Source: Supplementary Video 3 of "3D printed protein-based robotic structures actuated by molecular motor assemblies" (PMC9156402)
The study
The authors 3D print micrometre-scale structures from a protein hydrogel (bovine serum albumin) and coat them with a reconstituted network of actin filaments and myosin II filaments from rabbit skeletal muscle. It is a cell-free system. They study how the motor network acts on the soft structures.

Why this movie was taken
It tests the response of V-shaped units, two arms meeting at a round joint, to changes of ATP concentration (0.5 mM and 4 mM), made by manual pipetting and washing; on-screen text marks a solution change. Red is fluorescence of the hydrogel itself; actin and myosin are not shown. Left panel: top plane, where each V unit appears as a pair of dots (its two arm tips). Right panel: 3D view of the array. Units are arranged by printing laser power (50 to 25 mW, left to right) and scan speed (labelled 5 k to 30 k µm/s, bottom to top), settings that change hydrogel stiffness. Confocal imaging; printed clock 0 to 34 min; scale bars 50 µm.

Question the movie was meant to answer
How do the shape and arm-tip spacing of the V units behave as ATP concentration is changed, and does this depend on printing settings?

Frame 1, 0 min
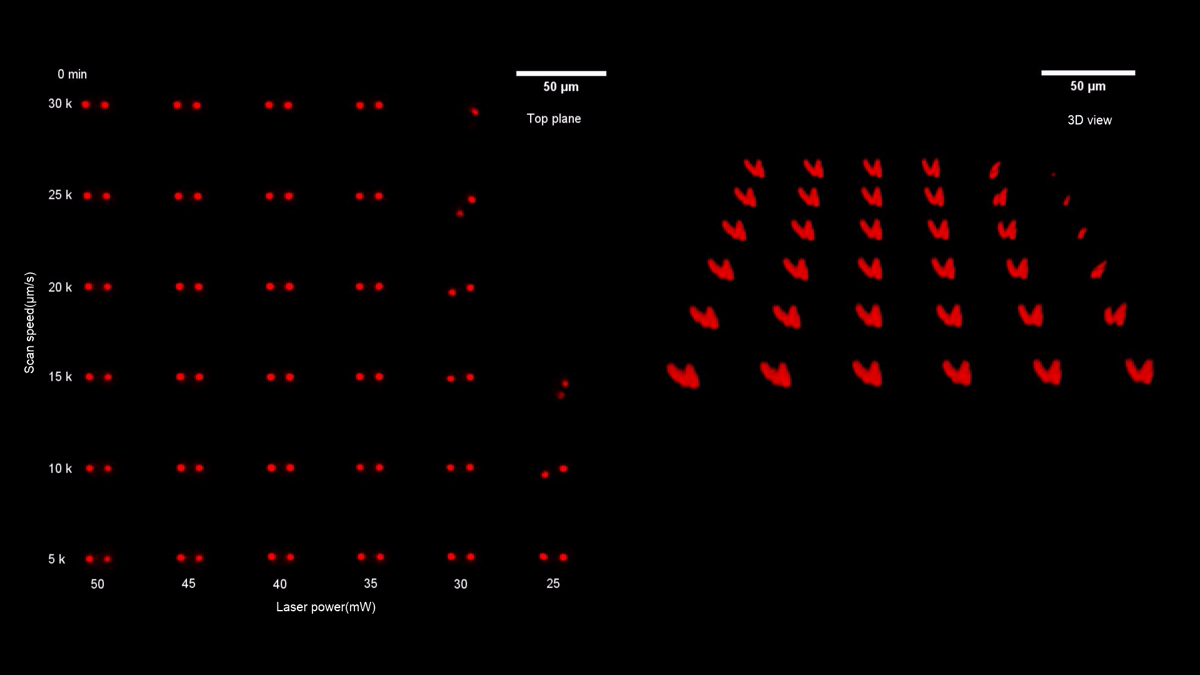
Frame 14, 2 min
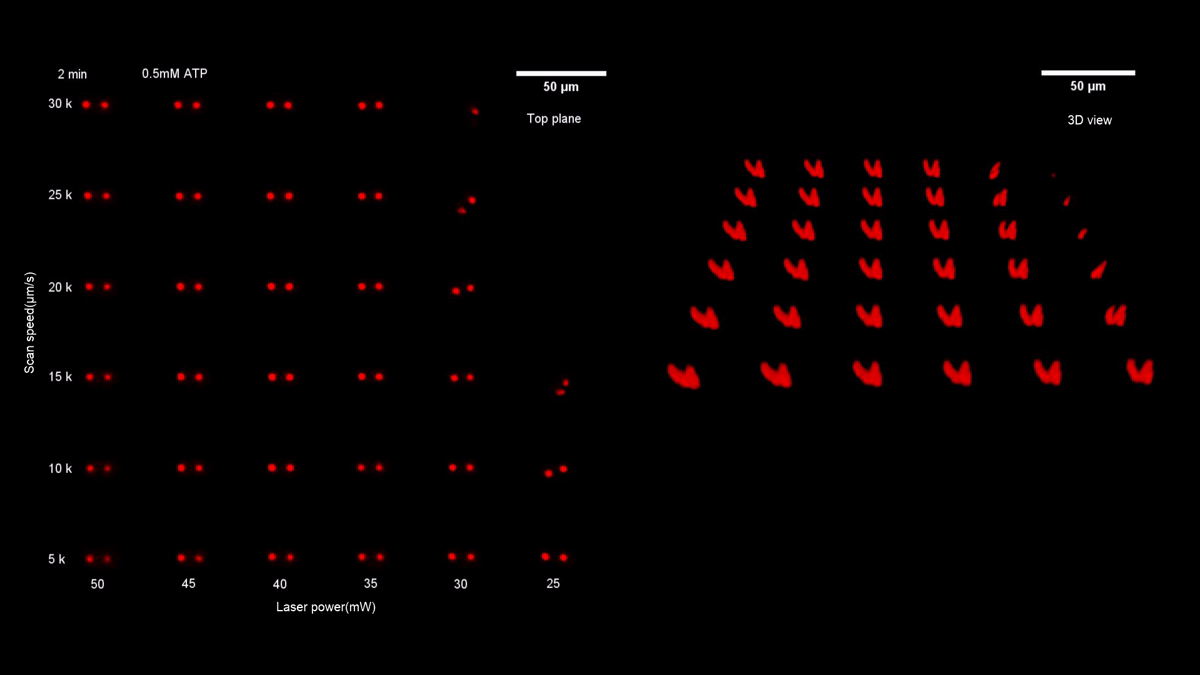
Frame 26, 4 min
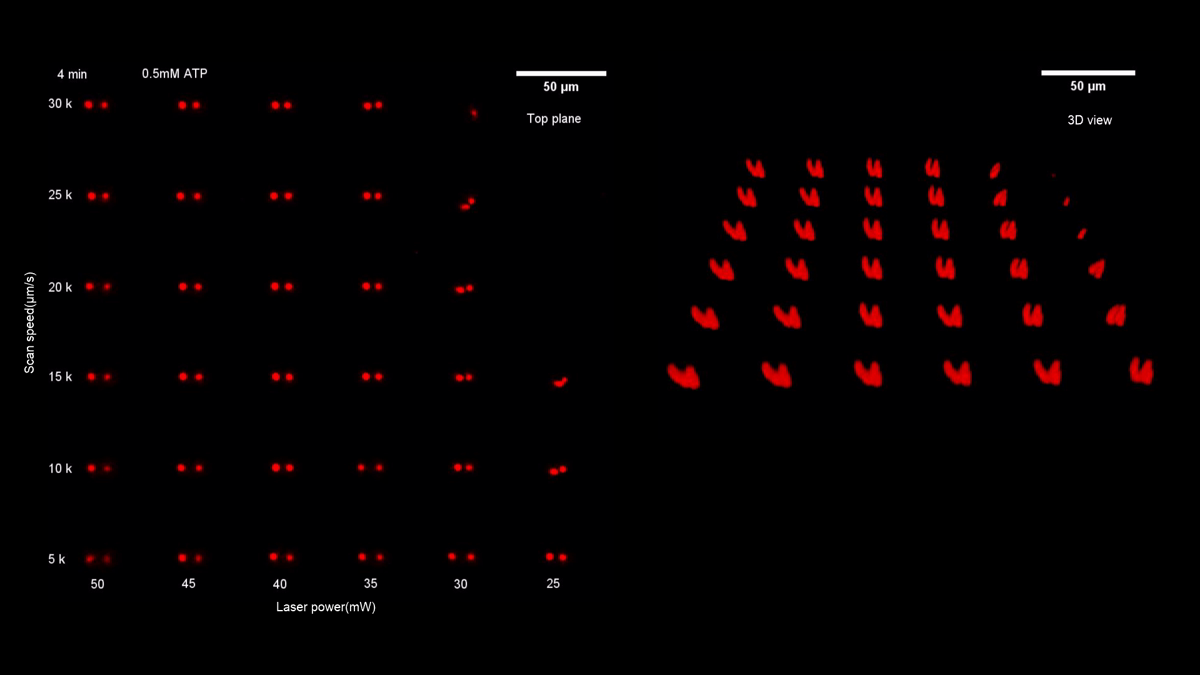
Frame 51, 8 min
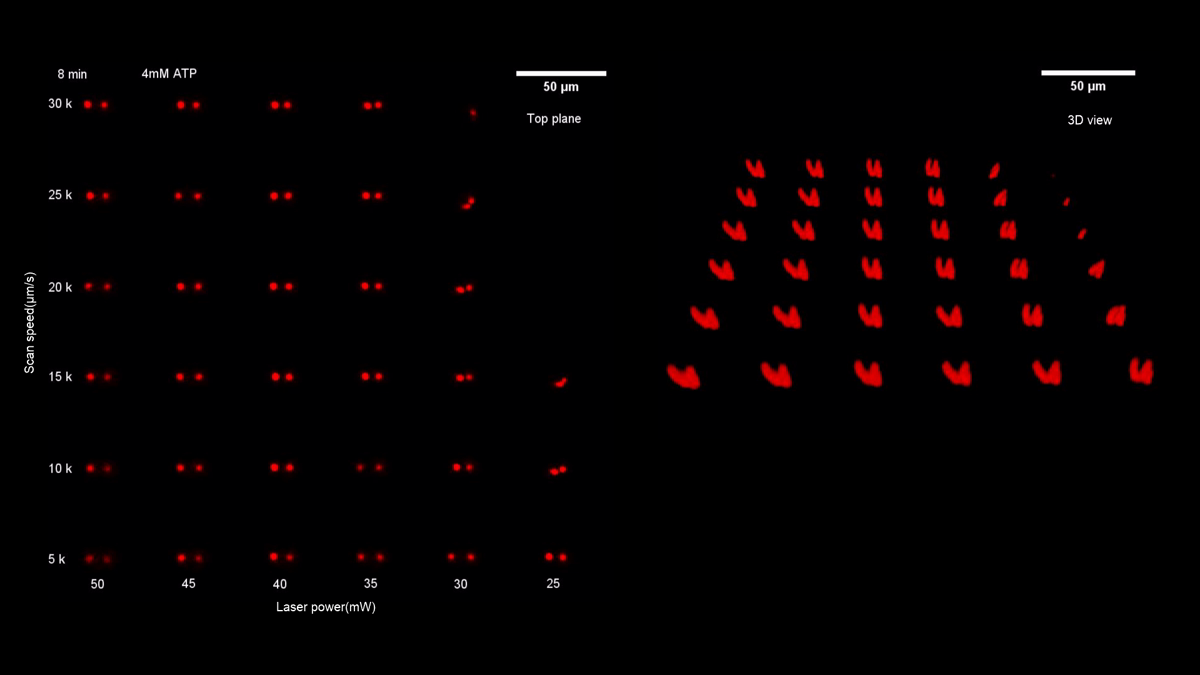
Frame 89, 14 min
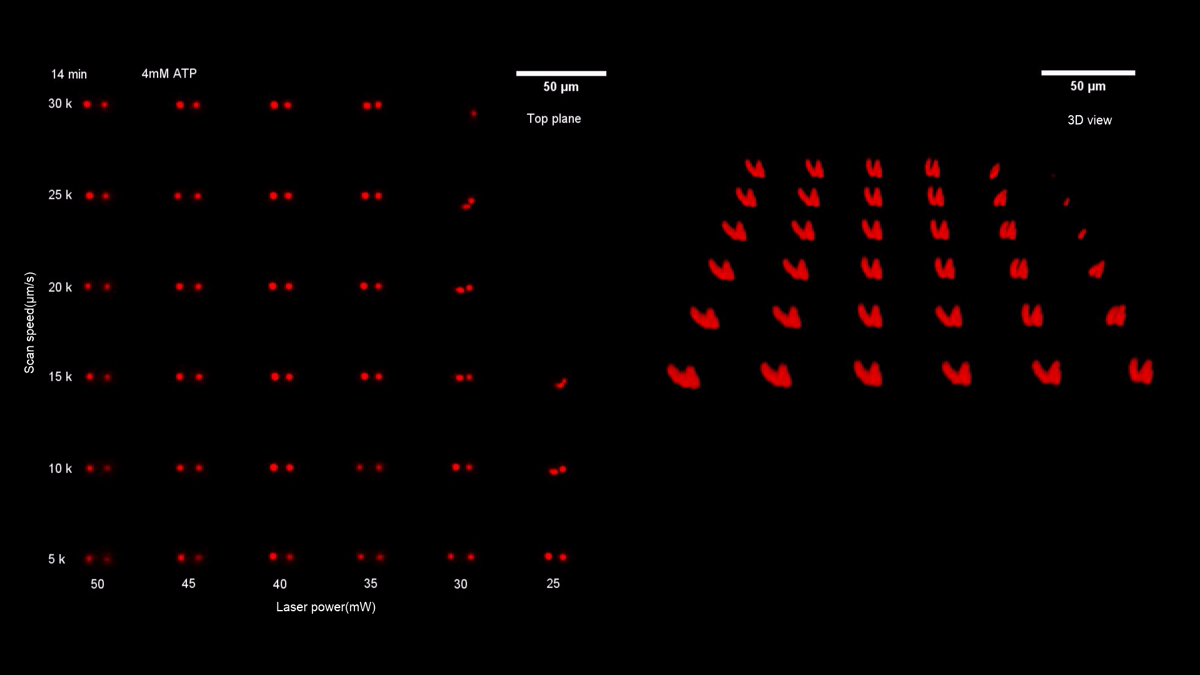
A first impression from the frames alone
ATP concentration sets arm spacing in both directions, and the motor coat still works after one release. Seen: many tip gaps fall from about 10.5 µm to 5.5-8 µm in 0.5 mM ATP, widen by about 1.5-2 µm within the first 2 min sample in 4 mM, hold for about 10 min, then narrow again after the wash (35 mW, 20 k: about 8.4 to 6.2 µm). Units that never closed do not narrow in the last phase, which argues against focus drift or uniform gel shrinkage. Known: more ATP speeds detachment of myosin heads from actin. Inferred: gap reports a balance between coat tension and gel elasticity, so more fuel gives less grip. With one cycle, fluid exchange remains a rival cause of the first release.

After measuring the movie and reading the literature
Protein V shapes close, reopen, close with ATP
Tiny protein V shapes coated with muscle motors close in low ATP, partly reopen when ATP is raised and, in most cases, slowly and less completely close again after washing back to low ATP, which is what the authors made this movie to show and already plotted.

What could not be tested comes first: this is one array and one cycle, with no mock exchange and no myosin-free exchange. The cause is therefore inferred.

The biology is simple: a contractile actin and myosin coat pulls together the arms of a soft protein V, and the gel pulls back. The file contains 18 images, 2 min apart. I fitted both tips in 31 intact units. Twenty-three had closed by at least 1 µm at 6 min, by 4.2 µm on average. In 4 mM ATP all 23 were wider by more than 0.3 µm at 10 min, and the gap then stayed almost level. After the wash 19 of 23 narrowed by more than 0.3 µm, by 0.84 µm on average over all 23. A second measure gave the same curves.

Microscope artefacts do not explain this. The tethered tips keep their pitch, mainly one arm moves, and all 8 open units widen while most closed ones narrow. Slow drift may add about 0.2 µm to the release.

Several measurements temper the reader's account. Release above 1.5 µm by 8 min occurred in 8 of 23 units. Only one reopened fully, and that one never reclosed. All 23 ended wider than at their first closure, and the second closure was slower: 32% done after 4 min against 80%. The open units are not a clean control, because two clearly closed and sprang back before 4 mM ATP. So ATP changes the gap in both directions, but does not set it.

The likely cause is that high ATP loosens myosin's hold, the authors' own explanation; their group earlier saw fewer long-lived attachments at 4 mM than at 1 µM ATP. The motors are unseen, however. ATP was raised to 4 mM in a buffer with 2 mM magnesium, and the authors admit shear and dilution. Local ATP depletion is possible, since no regeneration is mentioned, but light-triggered contraction within 40 s argues against it.

Video 7 shows a slight opening at 4 mM with no return step; Videos 2 and 4 show only closure.

The paper plots this cycle in Fig. 3c and stiffness dependence in Fig. 3d, shows the one-sided support in Supplementary Fig. 2c, and states the two contractions and declining reversibility. What remains new is only the per-unit count. The finding is real but is the paper's own result, so interest as a discovery is low.

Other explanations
1. Fluid exchange (shear, dilution of free motors, coat breakage) makes the first release: about 0.2 as main cause, not excluded. For: methods admit shear and dilution; 2 units sprang open before 4 mM; 45 mW/20 k never reclosed; second closure slow and incomplete in all 23. Against: 19/23 reclosed, so most coats were not broken; loss of free motors alone does not predict reclosure without new ones.
2. Excess ATP over magnesium: about 0.3 as a contributor. 4 mM ATP was added to a buffer with 2 mM MgCl2, so free magnesium falls and ionic strength rises (established chemistry). Not controlled.
3. Local ATP depletion: about 0.25 as a contributor. For: no regenerating system mentioned; the same lab saw no contraction above 1 µM when ATP was regenerated. Against: light release from 1 mM caged ATP completes contraction within 40 s, though the released amount is unknown; ATP was not measured.
4. Focus drift: rejected for the main effect. Tips dim (pair flux 0.5-0.9 of start) and open units widen, but drift has the wrong sign for reclosure; it may inflate the release by about 0.2 µm.
5. Uniform gel swelling or shrinkage: rejected by opposite signs in neighbours and mainly one-arm motion.

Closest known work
- PMC9156402 (source, opened): same movie, result and explanation, Fig. 3c-d.
- PMC3545444 (eLife 2013, opened), nearest other paper: rabbit muscle myofilaments on membrane-bound actin contract at 0.1-1 µM regenerated ATP and not at higher; over six times more long-dwelling filaments at 1 µM than at 4 mM, read as faster detachment. Same mechanism; no soft structure and a far lower contraction threshold.
- PMC11043346 (Nat Commun 2024, opened, passages only): lower ATP slightly slows ATP use and power in actin networks; no reversible shape switch.
- PMC3388086, PMC5007339 (search openings only).
Left as new: only per-unit counts (19/23 reclose; 2 clear early spring-backs), which refine the paper's own statement.

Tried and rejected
- 225 frames as independent: rejected, 18 images.
- Drift, scale change or gel shrinkage as main cause: rejected.
- Fit artefact: centroids agree.
- My first count of 22/23 reclosing: narrowed to 19/23 once noise was applied.
- Recovery-closure correlation as independent evidence: weakened, shared term.
- Broken units (30 mW/30 k, 25 mW/15 k and faster): excluded, fits ambiguous or empty.
- Open units as a clean no-motor control: rejected, some closed first.

